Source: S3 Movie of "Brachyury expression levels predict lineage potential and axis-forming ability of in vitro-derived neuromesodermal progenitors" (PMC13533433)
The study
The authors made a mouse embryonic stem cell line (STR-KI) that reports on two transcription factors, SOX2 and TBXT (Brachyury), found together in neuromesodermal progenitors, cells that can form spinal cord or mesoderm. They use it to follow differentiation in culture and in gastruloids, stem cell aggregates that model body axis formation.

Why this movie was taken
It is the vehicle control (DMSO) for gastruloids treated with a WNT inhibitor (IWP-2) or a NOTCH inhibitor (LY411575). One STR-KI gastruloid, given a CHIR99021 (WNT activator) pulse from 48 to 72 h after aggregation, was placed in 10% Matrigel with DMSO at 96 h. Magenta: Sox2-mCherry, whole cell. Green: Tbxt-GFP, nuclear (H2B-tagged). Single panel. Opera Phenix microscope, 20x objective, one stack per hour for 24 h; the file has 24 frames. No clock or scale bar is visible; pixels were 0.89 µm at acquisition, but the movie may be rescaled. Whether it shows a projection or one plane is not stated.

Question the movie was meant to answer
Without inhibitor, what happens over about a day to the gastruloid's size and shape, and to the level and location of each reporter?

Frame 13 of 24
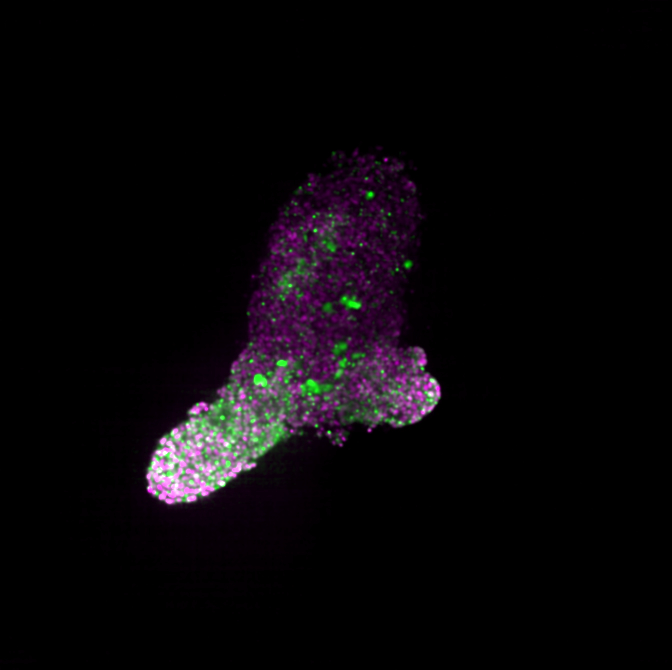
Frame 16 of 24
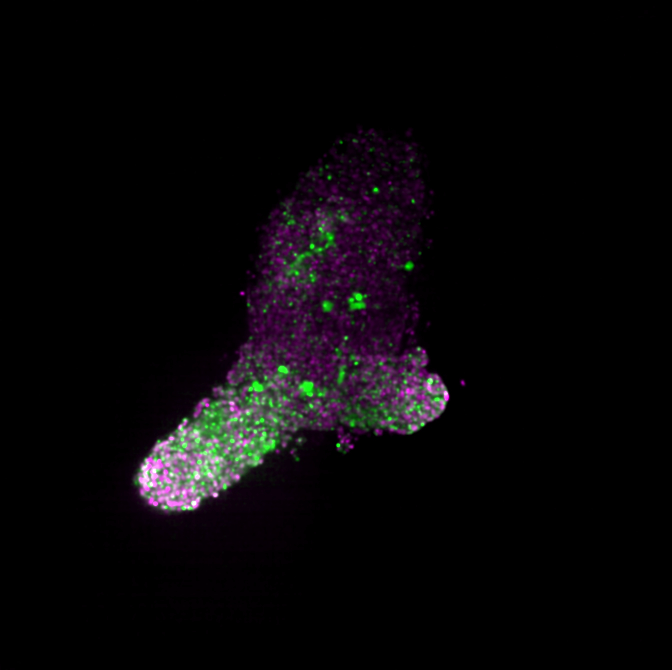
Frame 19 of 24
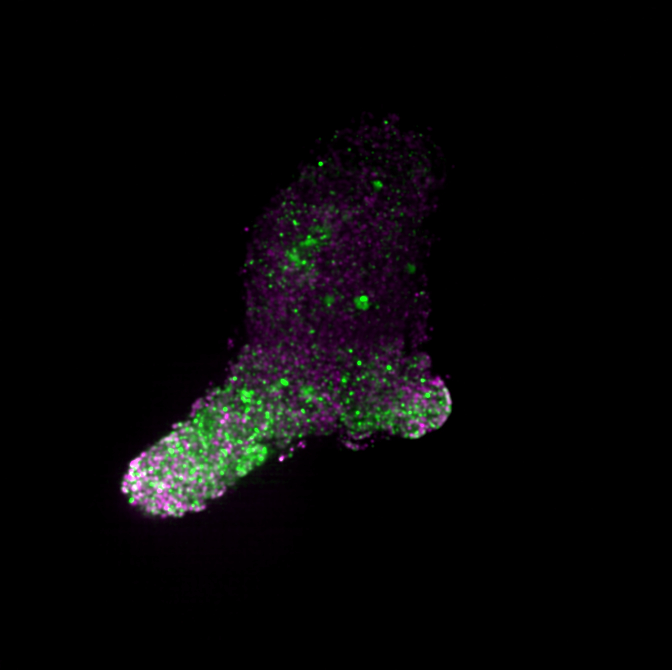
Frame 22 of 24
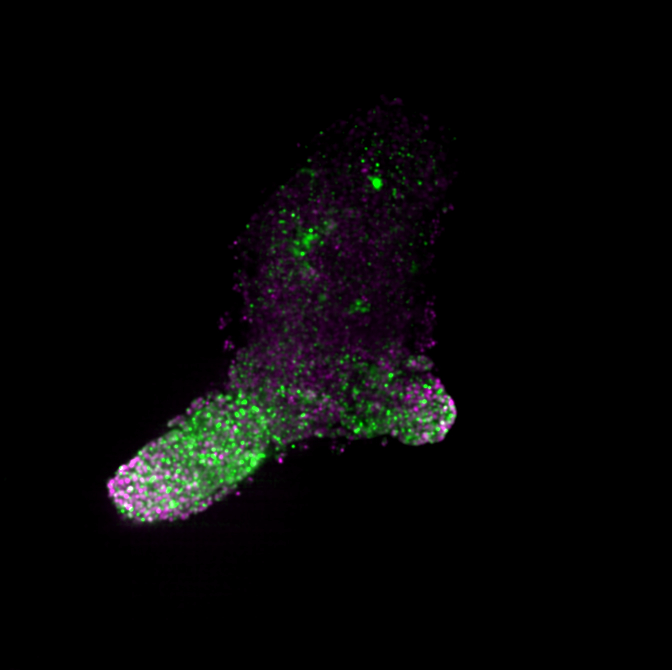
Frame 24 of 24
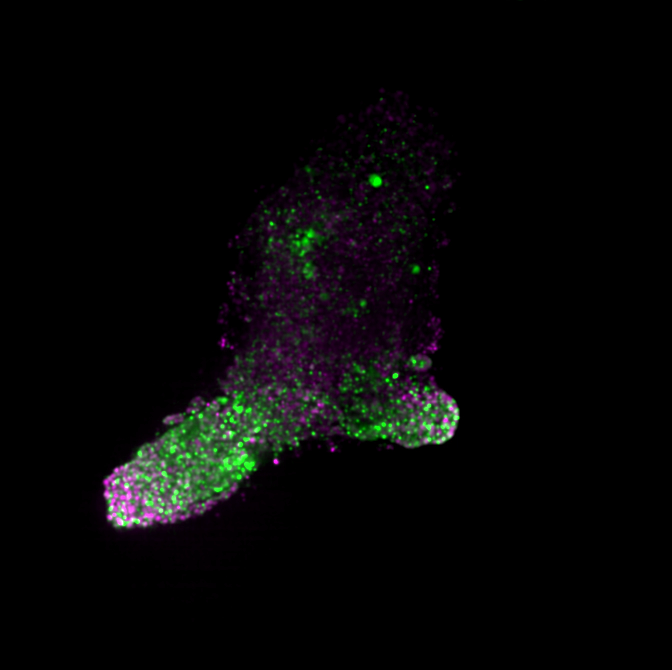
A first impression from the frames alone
Both outgrowths zone late with Sox2-mCherry outermost and Tbxt-GFP nuclei toward the trunk, the reverse of the simplest expected polarity. Seen: the tail tip starts bright in both reporters (frames 1-10). It ends as a Sox2-mCherry-rich rim with weaker Tbxt-GFP, while separate Tbxt-GFP nuclei fill the Sox2-poor base. The much smaller bud shows the same order over about the same hours (frames 16-24). Known: TBXT usually marks the extreme posterior of a gastruloid, and neural SOX2 tissue lies anterior to it. Inference: because outgrowths of different length zone together, the trigger may be elapsed time or the medium rather than tail length. One candidate is Matrigel contact favouring a SOX2-high epithelial state at exposed surfaces. Another is the tips exhausting their Tbxt-maintaining signal. The base nuclei may partly be H2B-GFP history, and a surface rim can look brighter because it is shallower.

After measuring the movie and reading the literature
Sox2 stays at growing tip, fades behind it
In one control mouse gastruloid, tissue behind the growing tip loses more of its Sox2 reporter than of its Brachyury reporter over a day, leaving a tip bright in both and a base bright mainly for Brachyury, as expected if progenitors at the tip turn into mesoderm behind it.

Untested first: there is one control fluorescence movie, no identity markers, no single-cell tracks, no z-stack, and the paper's Fig 4 could not be opened. Any cause below is inference.

The first reader saw both outgrowths end with Sox2-mCherry outermost and Tbxt-GFP toward the trunk, and read reversed polarity triggered by time, medium or Matrigel. This holds in one of the two outgrowths, and only for Sox2.

In the tail the Sox2/Tbxt ratio is almost uniform at frame 7 and strongly graded by frame 24, from about +0.4 log2 at the tip to -1.0 at the base, also in pixels well inside the outline. The reporters do not trade places. Sox2 falls more than twofold from tip to base; Tbxt is a plateau that drops in the neck. Tbxt at bright tip peaks is slightly below the base in two of four late frames and indistinguishable in the other two. The bud's neck becomes Sox2-poor, but both reporters are brightest at its outer edge, which ends slightly Tbxt-leaning.

Patches behind the tip were followed from three starting points by four methods, one using only the paired bright-field movie. Sox2 fell by a larger fraction than Tbxt in 12 of 12 tracks. Against a simple story, Tbxt also halved in 3 of 12, trackers ended up to about 50 px apart, and tip material lost both reporters about equally in three template tracks, or more Tbxt by flow. The bright tip is therefore a maintained zone, not proven unchanged cells.

The simplest reading is ordinary axis growth: an NMP-like tip, with tissue behind it dropping SOX2 first and TBXT later as it becomes mesoderm. The authors describe that sequence in embryos, and spatial transcriptomics places NMPs among and beside presomitic cells at the gastruloid posterior, although more intermixed than here. Stable H2B-GFP may exaggerate Tbxt in the base.

Matrigel or elapsed time alone are not supported: two of two treated gastruloids over the same hours end with Tbxt-leaning poles, but the inhibitors confound this. Bright-field lobes absent from fluorescence suggest one section or a median projection, so the bud may be part of something larger.

Fig 4D plots both reporters against distance from the pole, but the text does not discuss the control order. What remains, a possible late Tbxt decline at the tip, is weak. Interest is low.

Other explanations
1) H2B-GFP history makes the base look Tbxt-positive after transcription stops. For: H2B tag; GFP mostly outlasts mCherry in tracked material; GFP in S7 stays about 100-137 at the pole over 24 h. Against: authors report GFP falling within 2-3 h of inhibition. A modifier, not an alternative; 40% likely to contribute. Untested: needs Tbxt RNA.
2) Optical depth or bright rim. For: bud edge is brightest in both channels. Against: the tail gradient remains at fixed distance from the outline, and depth usually dims green more than red (general knowledge). z-depth untested. About 7% as the main cause.
3) mCherry bleaching. For: Sox2 falls through the trunk, and tracked tip patches also lose it. Against: in the same field tip peaks go 219 to 180 (clipped early) while base peaks go 183 to 68. Under 5% for the gradient; may add to overall dimming.
4) Matrigel contact favouring a Sox2-high surface. For: the paper finds Matrigel/Geltrex reduces mesoderm bias of clones. Against: inner pixels show the same tail gradient; bud edge is not Sox2-dominant; 2 of 2 treated poles in Matrigel end Tbxt-leaning, confounded by inhibitors. No Matrigel-free movie exists here. About 8%.
5) Tip exhausting its Tbxt-maintaining signal. For: Tbxt tip/base moves from about +0.3 to -0.2 and is below zero in 2 of 4 late frames; flow-tracked tip loses Tbxt more. Against: tip peaks still 135; 2 of 4 intervals include zero; template-tracked tip loses both equally. Small extra effect 25%; main cause about 8%.
6) Shared clock in two outgrowths. Against: bud lacks a Sox2-dominant edge, and it may be a slice of a larger lobe.

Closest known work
Nearest: PMC13623378 (opened in passages): spatial transcriptomics of 26 gastruloids; posterior mainly NMPs, patchily intermixed with presomitic cells (marker set includes T, Tbx6, Msgn1), differentiation front further anterior. Same territories; differs in being fixed RNA and more intermixed. Left as new: only a live one-gastruloid view of Sox2 falling before Tbxt behind the tip.
PMC13533433 (source, opened): same reporter; SOX2+/TBXT+ progenitors lose SOX2 on mesoderm commitment.
PMC5702072 (opened in passages): at 120 h T/Bra marks the tip, with Sox2/Sox1 extending away from it on one side; the polarity the first reader expected. Here the section's base is Sox2-poor.
PMC8492064 (opened in passages): bird progenitor zone mixes Sox2/Bra levels, Sox2-high enriched anteriorly and Bra-high posteriorly; opposite graded trend within the zone.
PMC13163482 (opened in passages): TBXT at the posterior end and in many but not all tips of multiaxial gastruloids; Sox2 wider, without direct co-localization.
PMC3484059 (abstract in search only): late chick tailbud loses Brachyury; related to rival 5.

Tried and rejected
Rim-only explanation of the tail gradient (not supported by outline-distance matching). Clear reversal of Tbxt (plateau). Bud copying the tail's Sox2-dominant tip (rejected). Same tip pattern in S5/S7 (absent). Dense bright-field optical flow gave no output; replaced by template matching. Fig 4 image not available. Frames 1-4 tail-axis profiles not used: halo and the unformed tail make the tip estimate unreliable.

